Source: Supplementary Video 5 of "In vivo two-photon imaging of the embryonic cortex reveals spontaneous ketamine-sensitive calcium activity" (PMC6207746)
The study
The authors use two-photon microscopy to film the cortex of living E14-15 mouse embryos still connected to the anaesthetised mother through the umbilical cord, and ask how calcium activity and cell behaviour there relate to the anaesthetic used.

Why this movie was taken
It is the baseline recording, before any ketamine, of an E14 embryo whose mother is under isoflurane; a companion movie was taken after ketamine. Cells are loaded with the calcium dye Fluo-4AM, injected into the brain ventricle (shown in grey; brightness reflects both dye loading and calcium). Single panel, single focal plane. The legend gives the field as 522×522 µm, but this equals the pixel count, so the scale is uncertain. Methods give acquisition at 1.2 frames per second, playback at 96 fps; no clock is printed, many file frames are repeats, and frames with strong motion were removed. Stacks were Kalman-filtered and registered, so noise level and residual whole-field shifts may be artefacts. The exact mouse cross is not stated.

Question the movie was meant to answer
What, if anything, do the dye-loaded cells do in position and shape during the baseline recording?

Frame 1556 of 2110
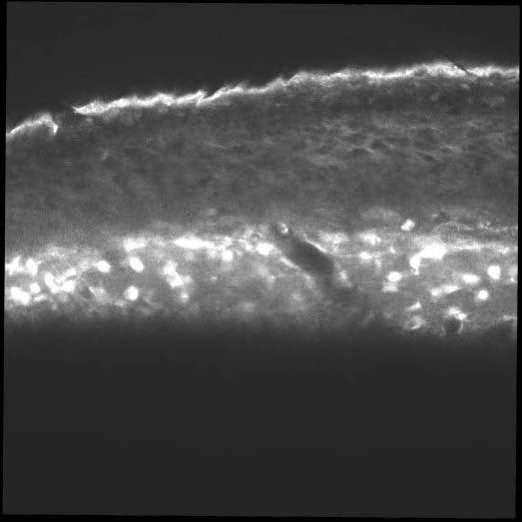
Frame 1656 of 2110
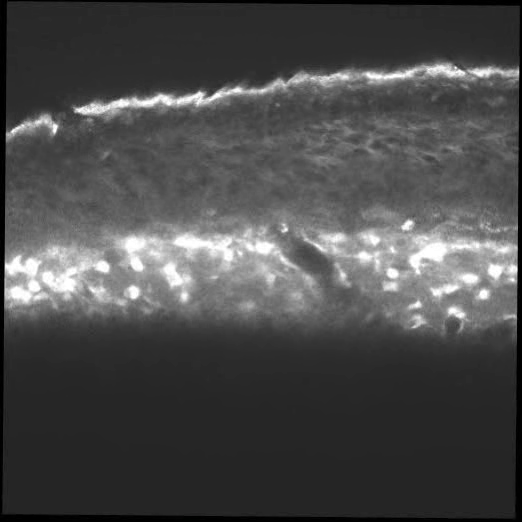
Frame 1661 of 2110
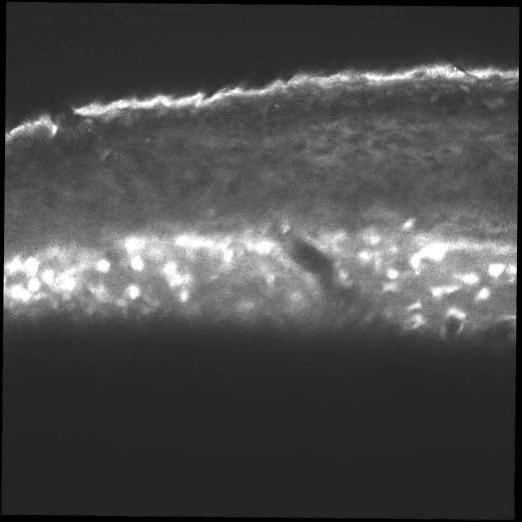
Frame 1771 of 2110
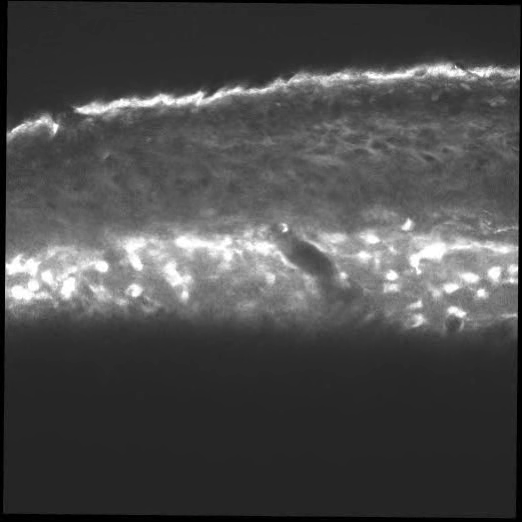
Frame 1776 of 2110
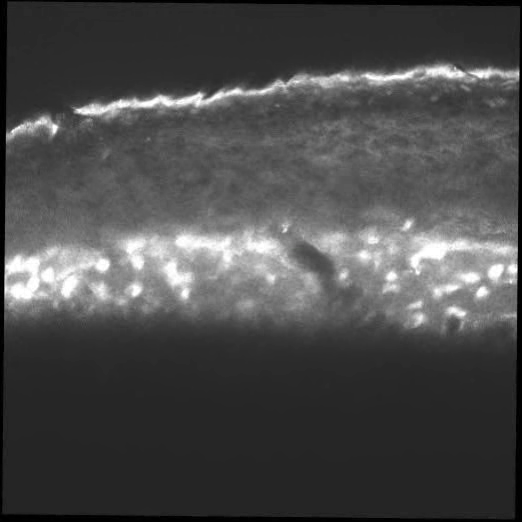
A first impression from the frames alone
A soma elongates toward the future flare site before the first flare, then creeps toward it. Frames: the soma is round and bright at 1384-1444, elongated by 1504-1556, and teardrop-shaped against the patch by 1985-2106. By eye it ends up most of a soma diameter further outward, while the round neighbour at similar depth hardly moves. Its shape changes partly reverse with depth slips, but the net outward course remains. Knowledge: calcium transients can accompany process extension and soma translocation in migrating neurons. Inference: the flare could lie in this cell's leading process or in the cells it contacts, linking local calcium and movement in one place. Deep tissue also drifts outward, so drift may contribute.

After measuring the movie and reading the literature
A cell stretches outward, but not flare-linked
In a living mouse embryo's cortex one cell body (1 of 10 tracked) turns, lengthens and shifts outward by about half its length, starting well before a nearby brightness flare and not following the flares, and a single imaging plane that jumps in depth cannot show how much of this is real movement.

What cannot be tested comes first: there is no z-stack, so a moving cell and a drifting section through a tilted cell cannot be told apart. Everything here concerns one soma and two large flares.

The sequence the first reader saw exists in the images, with its main contrast weakened. The cell lies near (138,265) px; the patch, about 20 px further out, brightens from about frame 1505 and again from about 1600, with no depth slip at either onset. Before the first flare the soma's long axis turns steadily, from 71 degrees off vertical at 1261 to 44 at 1501, and its axis ratio rises from 1.3-1.4 to 1.7, later about 2. It is still elongated at 1573-1577, between flares, so glow is not the whole cause.

Part of the 'round' stage is a slip effect. The axis ratio drops at 10 of 12 slips in this cell and 11 of 12 in its neighbour B, often recovering afterwards; blurring does not reproduce it in the five slips tested. Against a general plane effect, neighbour C shows it at only 7 of 12, or 3 of 12 at a lower threshold.

Outward movement survives local correction: 5.9 px from 1361 to 1881, the largest of 10 tracked somas, but B reaches 4.8. This is about half its length, not most of a diameter. The advance is outward in 7 of 7 time windows, and the flow method recovered a known synthetic shift. After ketamine, 2 of 11 somas shift as far and one elongates more, so the behaviour is not distinctive.

A flare link is not supported. The cell already advances at 1.0 px per 100 frames before any flare. Its fastest window (1.80) contains the first flare, which favours a link; its slowest (0.62) contains the second, which does not. The outer edge gains 1.3 px at the first flare, where glow interferes, and makes its main step after the slip at 1777, when both flares are over. The flare also covers more than this cell's tip.

The source paper cites this movie for motile cells, quantifies translocation in Fig 7 and shape change in Fig 8, and found only one of 26 cells tending to link migration with calcium. It also concedes the limits of one focal plane. An explant study reports slow calcium rises, not flares, in neurons translocating into this layer.

I conclude, at about 50%, ordinary slow outward movement of one soma with its outline altered by depth jumps; about 40%, plane change alone. Cause, cell type and any tie to the flare remain untested or unsupported.

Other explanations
1. Plane change only: a drifting section through a tilted or tapered cell, or two overlapping cells. About 40%. For: slip rounding not explained by blur; slip and relaxation images anticorrelated in A (-0.27 to -0.76), B (-0.48 to -0.92) and band (-0.46 to -0.57). Against: C mostly does not round at slips, steady advance in 7 of 7 windows; shape does not return fully.
2. Calcium-linked movement, flare in A's own process or contacts. About 5%. For: alignment and order; fastest window is the one holding the first flare (1489-1565: 1.80 px per 100 frames; others 0.62-1.30), and the outer edge gains 1.3 px at it (26.7 at 1481, 28.0 at 1521), though glow also moves that edge. Against: the window holding the second flare is the slowest (1565-1641: 0.62); already 1.0 before any flare; main outer-edge step follows the 1777 slip, after both flares; the flare is wider than the cell and includes a spot near (155,255). n=1 cell, 2 flares.
3. Flare glow or saturation alone. About 5%. Against: AR 1.7-1.8 at 1573-1577 with the patch back near 222. It does inflate masks at 1513-1530.

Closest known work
Nearest, opened: PMC6207746 (source). Same: somatic translocation and shape change in this very movie, and almost no calcium-migration correlation (1 of 26). Differs: does not describe this cell beside a flaring patch. Left as new: one anecdote of order in time, unsupported as a link.
PMC10455361 (opened, passages): E15 whole-hemisphere explants; neurons translocating into the marginal zone show slow calcium rise without high-amplitude transients while Cajal-Retzius cells spike. Differs: explant, sparse ratiometric label, z-stacks, hours.
PMC4701926 (opened, passages): same group's preparation, laser-evoked waves, stability limits.
PMC11790904 (search abstract only): process extension then soma translocation through membrane tension.

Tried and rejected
Local thresholding merged A with the patch, replaced by watershed masks at two levels and edge kymographs. Rejected: flares as slips; blur as cause of rounding (5 of 5 slips); glow as the whole cause. My first view that plane change was the leading explanation was weakened by neighbour C and by steady advance in 7 of 7 windows. Optical flow at A itself is unreliable near saturation, so ring flow was used, with a synthetic control. No speed in real units: repeated frames and uncertain field.

